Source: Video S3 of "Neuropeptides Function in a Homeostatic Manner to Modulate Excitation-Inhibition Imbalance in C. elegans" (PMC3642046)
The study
The authors work with C. elegans carrying acr-2(gf), a gain-of-function mutation in an acetylcholine receptor subunit of the cholinergic motor neurons. Earlier work showed that this mutation disturbs the balance of excitation and inhibition in the locomotor circuit and causes spontaneous convulsions. They test what neuropeptide processing and release do in this background.

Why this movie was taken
It shows the locomotion of an adult that carries acr-2(gf) together with a loss-of-function mutation in unc-31, which encodes the CAPS protein needed for release of dense core vesicles. It belongs to a set of locomotion videos that includes acr-2(gf) alone. Single panel, one worm on an agar plate, no fluorescent marker and no drug treatment mentioned. For scoring, the methods describe young adults on fresh NGM plates filmed for 90 s at five frames per second; the roughly 450 distinct frames fit this, but the timing is not stated for this file. No clock or scale bar. The authors define a convulsion as a visible shortening of body length.

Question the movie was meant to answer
How does an adult with both mutations move, and does its body visibly shorten, and if so how often?

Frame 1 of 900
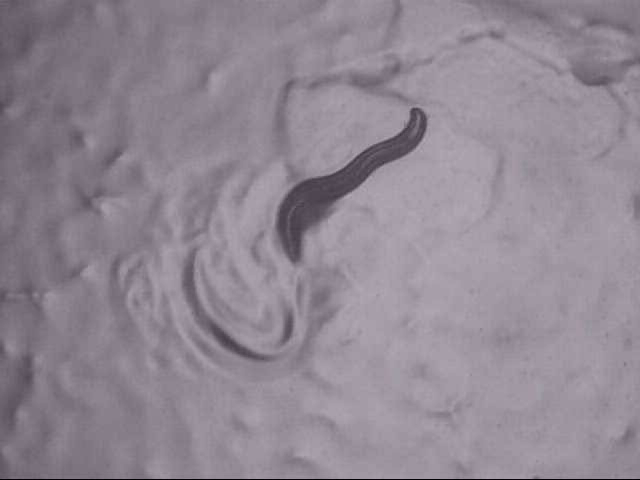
The system is the locomotor circuit of an adult worm. Cholinergic motor neurons excite body wall muscle on one side and, through GABAergic neurons, relax the opposite side, so that alternating dorsal and ventral bends travel along the body and push it over the agar. ACR-2 is part of an acetylcholine receptor on the cholinergic neurons themselves. Earlier work showed that the gain-of-function form overexcites them and weakens inhibition, so muscles on both sides can contract together and shorten the worm. Losing UNC-31/CAPS impairs release of dense core vesicles, which carry neuropeptides; in other work, unc-31 single mutants are sluggish. The movie asks whether losing this modulation makes convulsions rarer or more frequent.

At this moment the animal holds a shallow S-shaped posture, so dorsal and ventral muscles are bending different regions in opposite directions rather than all contracting equally. The blunter end, hooked over, is probably the head, and the pointed end the tail. Curved grooves in the surface by the tail probably record earlier movement by this worm. The body looks rather stout, but a single frame cannot separate build from contraction; this length is only a provisional reference, and no convulsion can be called yet.

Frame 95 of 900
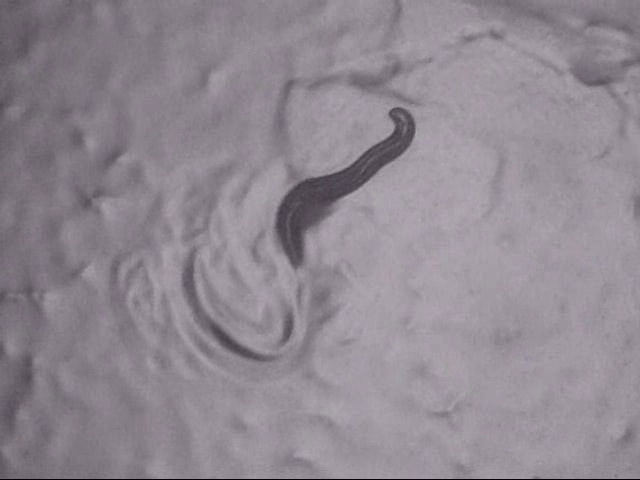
The head and neck work while the rest of the body stays parked. The anterior tip uncurls from its first hook, swings across to the opposite side, then swings back and hooks more tightly than at the start, so the muscles on the two sides of the head are still being driven in alternation. This searching movement supports calling that end the head. No bend travels back along the body: the midbody curve and tail keep their shape and place, and the worm makes no clear progress.

Head muscles are driven largely by nerve ring motor neurons, whereas ACR-2 acts in the ventral cord neurons that drive the body. The split therefore probably reflects a body circuit that is not propagating the wave, in keeping with the sluggishness of unc-31 mutants, though a brief voluntary pause would look the same. The head's reach changes mainly because the neck bends; the trunk does not visibly shorten at the moments sampled, so there is no convulsion to count yet.

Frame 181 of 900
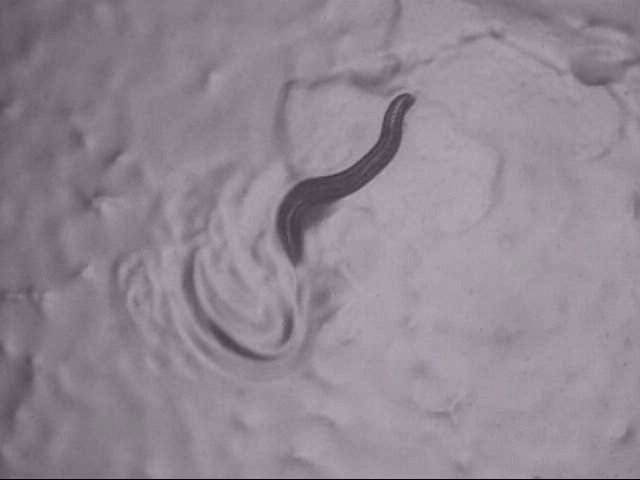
The neck circuit switches sides again, and this time the bend spreads a little way into the front of the body before stalling. The head first holds its hook, then straightens and curls to the opposite side, relaxes partly and curls that way again. Behind it, the older neck bend broadens and shifts slightly rearward, so muscle just behind the head is responding. The midbody curve and tail stay in place, so this weak wave gives no thrust.

A fifth of the recording has now passed with the rear body parked, which makes a brief pause less likely than a lasting failure to propagate bends. In other work, loss of UNC-31 lowers motor neuron drive, partly through weaker neuropeptide signalling; abnormal steady muscle tone from acr-2(gf) could also hold the posture, and the movie cannot separate these. The head's reach changes by bending, and the trunk keeps its length, so no convulsion is evident in the moments sampled.

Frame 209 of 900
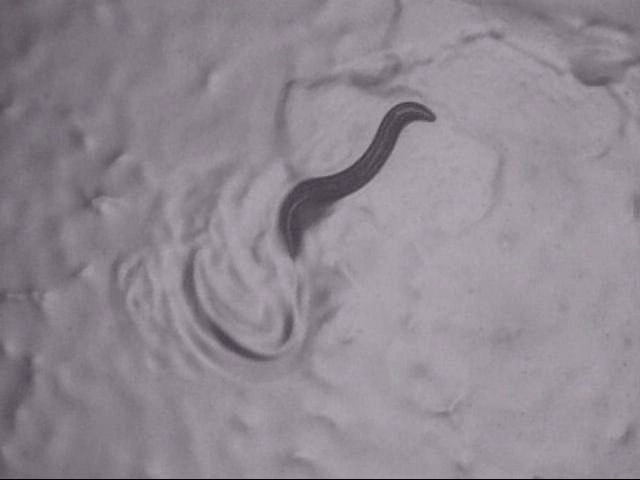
The worm now makes its first slight forward creep. Muscle on one side of the neck contracts steadily, turning a slight curl of the head into a clear hook without switching sides. As the head extends along this curve, the older, opposite bend behind the neck shifts a little toward the tail, the direction expected of a forward wave. The tail tip also draws forward by a few percent of body length, while the large rear bend barely changes shape.

Some drive from the ventral cord motor neurons is therefore probably reaching the trunk, though weakly and slowly. This softens the earlier idea of a rear body that cannot respond: propagation looks damped, not absent. Low motor drive from losing UNC-31 remains a plausible cause, but abnormal muscle tone could also resist the wave.

The tail's advance is not shortening, because the head advances as well and length along the curved body stays about the same. No convulsion is visible.

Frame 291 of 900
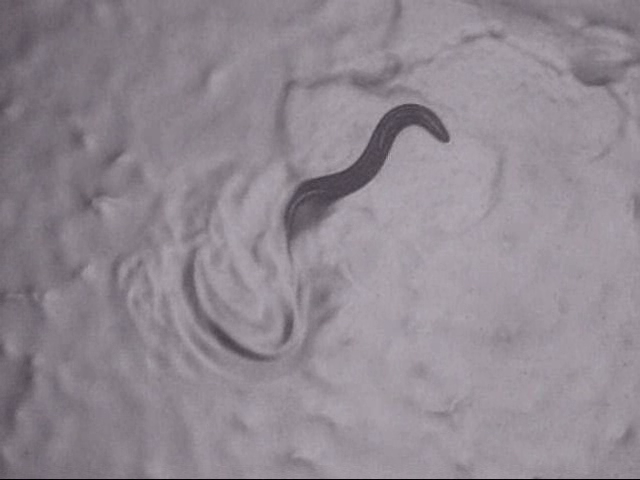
The worm keeps creeping forward, and the trunk now clearly takes part. Head muscles first ease the hook, nod slightly, then contract again on the same side, so that by the end the head and neck form a deeper arch. The arch and rear bend stay almost fixed on the agar while the body slides through them, bringing the narrower tail into the rear bend. Relative to the body, the bends therefore move tailward, as in normal forward crawling, which supports damped propagation over a failed wave.

The head gains only about a tenth of a body length; if this file runs for 90 s, that takes about 8 s, far slower than typical wild-type crawling. Weak motor drive without UNC-31 probably contributes.

The grey wedge inside the rear bend stays beside the narrowing tail, so it is probably a shadow or fluid film, and earlier apparent stoutness there was not evidence of contraction. Curved length shows no clear shortening, so no convulsion is evident.

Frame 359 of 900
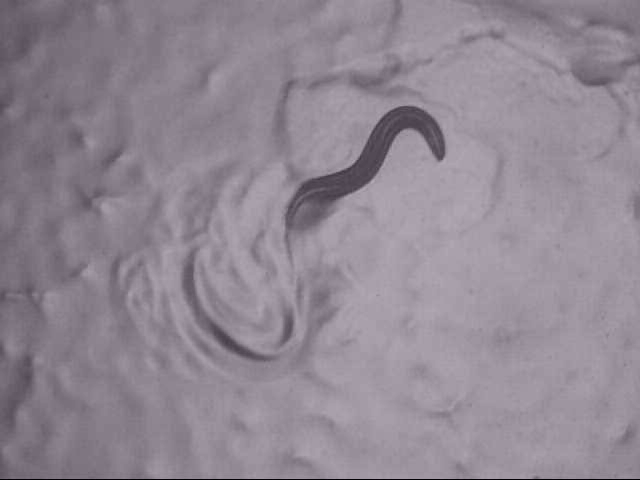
The head and body circuits still run at different paces: the head makes a quick half-swing while the trunk continues its slow creep. Head muscles first relax the hook and flick the tip outward, leaving the neck arch almost unchanged. They then pull the tip sharply back, and the head settles into a deeper hook with only small nods. The outward flick does not spread into the neck, so it resembles foraging more than the start of a new body bend.

Meanwhile the neck arch and rear bend keep their places on the agar as the body slides through them. The head extends farther beyond the arch and the tail draws in, each by roughly a twentieth of a body length. This supports weak, damped propagation, probably from reduced motor drive.

Because both ends advance together and the trunk keeps its width, no convulsion is visible. In earlier work acr-2(gf) alone convulsed about nine times a minute [PMC2787625], so about five would be expected by now if the file runs for 90 s. Seeing none therefore already hints that convulsions are rarer here, although one worm cannot show it.

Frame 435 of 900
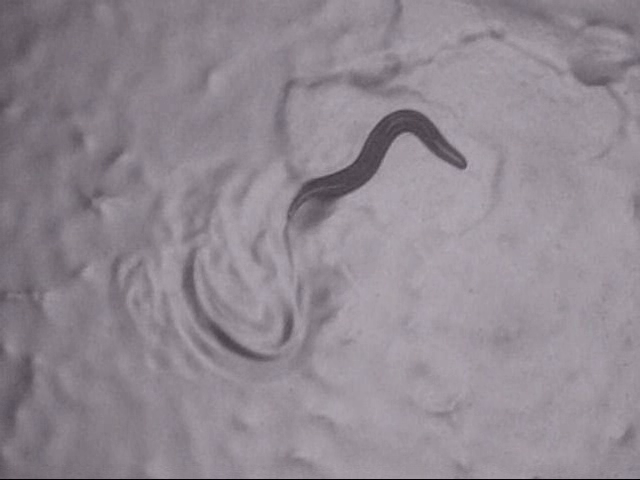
The head circuit is now switching sides repeatedly, and the hook that lasted through the earlier creep is opening out. The tip curls outward past straight, so opposing head muscles are probably contracting rather than the old side merely relaxing. It is then pulled partly back and curls outward again before the head and neck settle into a nearly straight line. Unlike the earlier flick, this change reaches the front of the neck, so it may be the start of a new, opposite bend.

The trunk hardly answers: the neck arch and rear bend keep their places on the agar while the head reaches roughly a twentieth of a body length farther from the arch and the tail draws in only slightly. Active head swings with such slow progress still point to weak transmission of bends along the body.

Most of the added head reach comes from unbending and slight creep, and curved length does not visibly fall. Nearly halfway through, no convulsion is evident in the moments sampled.

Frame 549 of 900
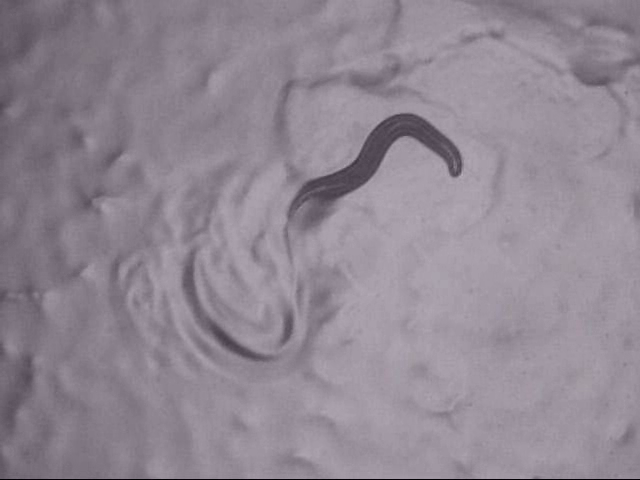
The worm's creep has stalled, while its head circuit keeps alternating. The tip curls to the old hook side, straightens, swings outward past straight, then returns and ends in a hook on the original side. At its widest, the outward swing bends the front of the neck, but it reverses there: the neck arch flattens only slightly, and the rear bend and tail stay put. The possible new bend in my last note therefore did not develop into a body wave.

Head drive is evidently present, so the weak link is probably transmission into the ventral cord circuit or its output to trunk muscle. Low motor drive without UNC-31 would fit, but abnormal muscle tone or a pause could also stop the creep.

Just before the widest outward swing, the head's reach drops by a few percent of body length and its tip looks blunt, perhaps because it lifts or curls. The tail and trunk do not draw in, so I would not count this as a convulsion.

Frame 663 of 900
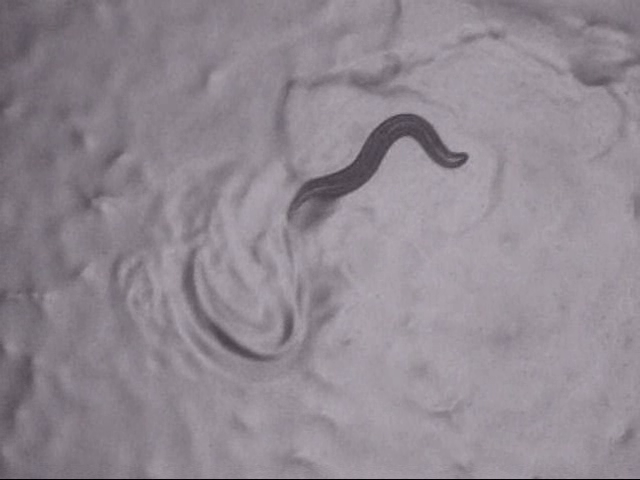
The worm stays parked while its head circuit alternates in wider swings. The head leaves the hook, straightens and tips outward, then swings back to the old side, where the whole front of the neck joins in and deepens the arch. The tip then reverses into the sharpest outward curl since the creep began. This time the front limb of the neck arch stays steep as the head reverses, so adjacent regions now bend in opposite directions, which is how a new forward wave would begin.

No bend passes farther back. As the head swings to the old side, the tail slips rearward by one or two percent of body length, so the body is pushed back slightly and not forward; this is too small to call a reversal. The rear bend otherwise holds its place, supporting a weak link between head drive and trunk muscle. Low motor drive without UNC-31 and abnormal muscle tone both remain possible, but a brief pause now looks less likely.

As the head then reverses outward, its reach drops for about a second and its tip looks blunt, probably because the worm lifts its head off the agar. The neck behind it does not draw back and the trunk does not thicken, so this is not a convulsion.

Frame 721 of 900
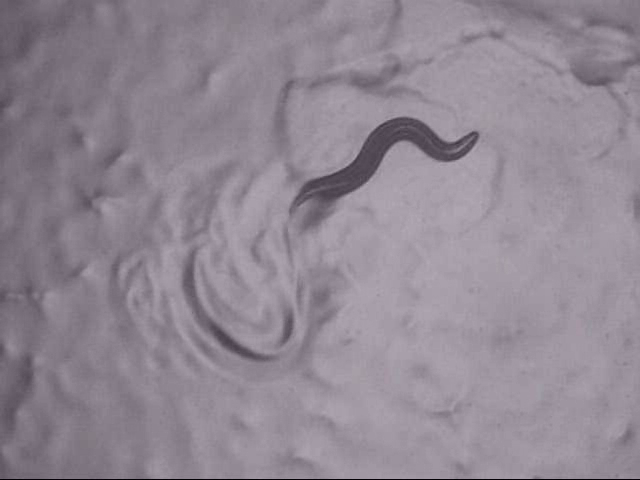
The outward bend noted last time takes hold, and the head circuit begins to pass it into the neck. Head muscles first deepen the outward curl, then ease it until the tip is almost straight, then contract again on that same side. By the end, the bend's deepest point lies farther behind the tip, with more of the head extending beyond it. Unlike the earlier swing that reversed, this bend persists and shifts tailward relative to the body, which supports the start of a forward wave.

The older neck arch flattens slightly, and the tail draws in by about two percent of body length. Most of this comes in one quick step, lasting under a second, as the deepened curl begins to ease; it makes up for the earlier rearward slip and hardly counts as steady creep. The rear bend barely changes, so transmission still looks damped rather than absent. Weak motor drive without UNC-31 remains a likely contributor, though abnormal muscle tone could also slow the wave.

The tail's step might suggest a brief contraction, but the head is reaching farther at the same time and the trunk keeps its width, so no convulsion is evident.

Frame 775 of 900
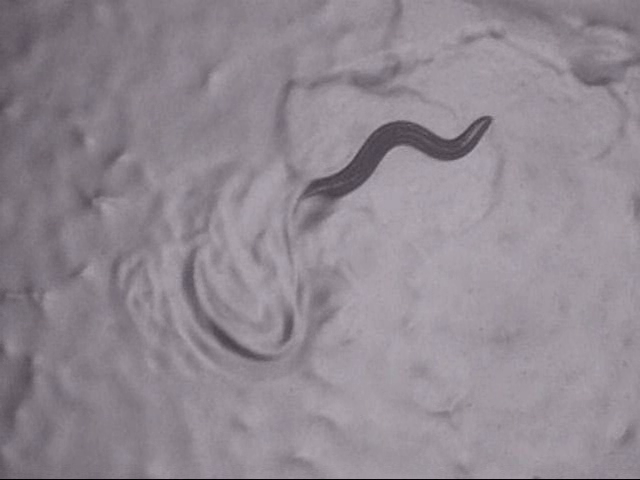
The worm resumes its forward creep, and the outward head bend becomes an established bend of the neck. Head muscles first ease the tip nearly straight, then contract again on the outward side, so the front of the head swings up steeply. The new bend's deepest point stays almost fixed on the agar while more of the head extends beyond it, so relative to the body the bend moves tailward, as in a normal forward wave. The older neck arch broadens and shifts slightly rearward, and the tail draws in by about a twentieth of a body length, which confirms that creep has restarted.

Once a head bend is sustained, the ventral cord circuit can evidently carry it, though slowly. Many head swings die out, so a high threshold for starting body waves is a possible reason, with low motor drive without UNC-31 a likely contributor.

Head and tail advance together and curved length is about constant, so no convulsion is visible.

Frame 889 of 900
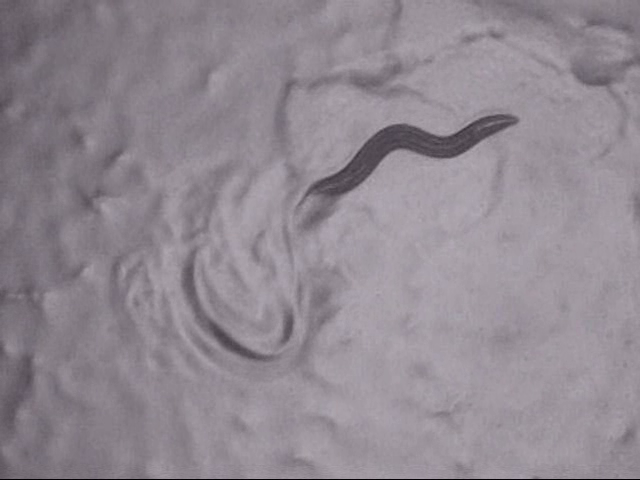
The neck circuit carries the new bend one step further, and the head starts to switch sides for the next half-cycle. The steeply raised head slides forward around that bend, whose deepest point hardly moves on the agar. The tip then dips toward the old side, pauses and extends again. Both neck bends become shallower and the rear body barely answers, the tail advancing by only about two percent of body length, so part of the head's gain comes from unbending.

The trunk keeps its width and curved length does not fall, so no convulsion is visible. Across the recording, active head swings accompany only rare, slow body waves, and I saw no shortening of the trunk. This fits UNC-31 loss lowering motor drive enough to blunt both locomotion and the co-contraction expected from acr-2(gf), which alone gave about nine convulsions a minute in earlier work [PMC2787625]. One worm cannot establish that, and loss of UNC-31 may act on many parts of the circuit.

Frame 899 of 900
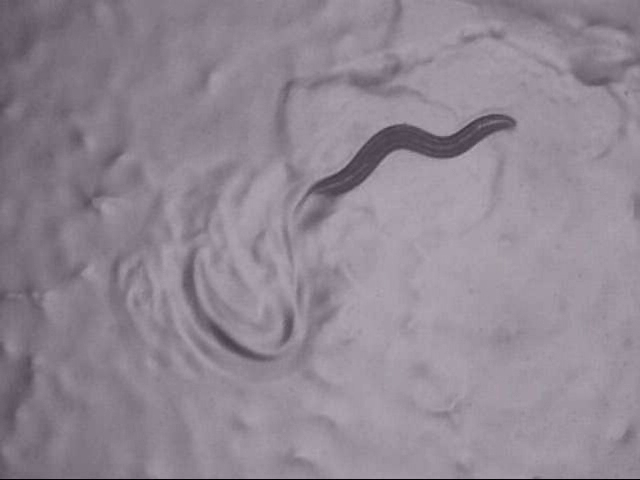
The head circuit begins another turn toward the old side, while the trunk stays parked. Muscles on that side draw the tip over progressively, so the nearly straight front of the head ends in a small, rounded hook. The bend stays within the head: both neck bends, the rear body and the tail keep their places. It may be the start of the next half-cycle, but many earlier head swings died out at this stage, and the recording ends before this one can be told apart from foraging.

The tip loses about one percent of body length in reach because it curls. The tail does not draw in and the trunk does not thicken, so this is not a convulsion. The worm therefore finishes as it began, with an active head and a weakly responding body, which still fits low motor drive without UNC-31 but does not exclude abnormal muscle tone.

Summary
Head motor neurons bend the head, and ventral cord cholinergic and GABAergic neurons produce alternating body bends that move the worm. acr-2(gf) overexcites the cholinergic neurons, while losing UNC-31/CAPS impairs neuropeptide release.

Times assume a 90 s file. In the first 18 s (frames 1–181), the head switched sides while the rear body stayed parked. From about 19 to 41 s (to about frame 410), the worm crept forward, its trunk sliding through bends almost fixed on the agar. From then to about 66 s (frame 663), the head kept swinging but creep stalled, and near frame 600 the tail slipped back by one or two percent of body length. From about 66 to 78 s (frames 663–775), one outward head bend persisted and became a neck bend; the tail took a small quick step, and creep resumed near the end of this period. At the end, the head began another turn while the trunk stayed nearly still. The tail advanced by about a third of a body length in all, roughly a quarter of it in the first creep. The circuit can carry a forward wave, but rarely and slowly, probably through low motor drive.

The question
The double mutant is very sluggish: its head is active, its body waves are rare, and it makes little progress (compare frames 1, 435 and 899). I count no convulsion. The trunk kept its width, internal features kept their distance from the head, and when the tail drew in during creep the head advanced as well. Near frames 495 and 650 head reach dropped for about a second, but the tip looked blunt and the neck and trunk did not draw in, so the worm probably lifted its head. Earlier work found about nine convulsions a minute in acr-2(gf) alone, scored there as the nose moving back while the tail stays [PMC2787625], so about 13 would be expected in 90 s. In the acr-2(gf) movie of this set, the head abruptly draws back while the midbody holds its place (its frames 869–877), which I never saw here. That worm also makes little progress, so the sluggishness here cannot be put down to UNC-31 loss alone. Zero in one worm fits strong suppression but does not give a rate.

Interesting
1. Head swings often died out in the neck, whereas the sustained hook before the first creep and the sustained bend after frame 663 were both followed by movement. Body waves may need a head bend that outlasts some threshold. The mismatch is clear; the threshold is a guess. Track head and body curvature in many worms, including both single mutants, while imaging calcium in B-type motor neurons or activating them with light.

2. No reversal was seen, only the small tail slip near frame 600; wild-type worms often reverse within such a time. Backward command or A-type motor output may also be weak. Confidence is low with one worm. Test with touch, or by activating AVA with light, and restore UNC-31 in selected neurons. In other work unc-31 mutants release less acetylcholine when stimulated, yet their muscles respond more strongly [PMC12088594], so output at the muscle should be measured and not assumed low.

3. The withdrawing tail uncovers a narrow track (clear from about frame 291) leading toward a deep, sharply curved groove. The worm probably made the groove, perhaps by staying in or repeating a tight turn. I am fairly confident of the track, unsure of the dwelling. Longer recordings on fresh agar would show whether bouts of parking recur.

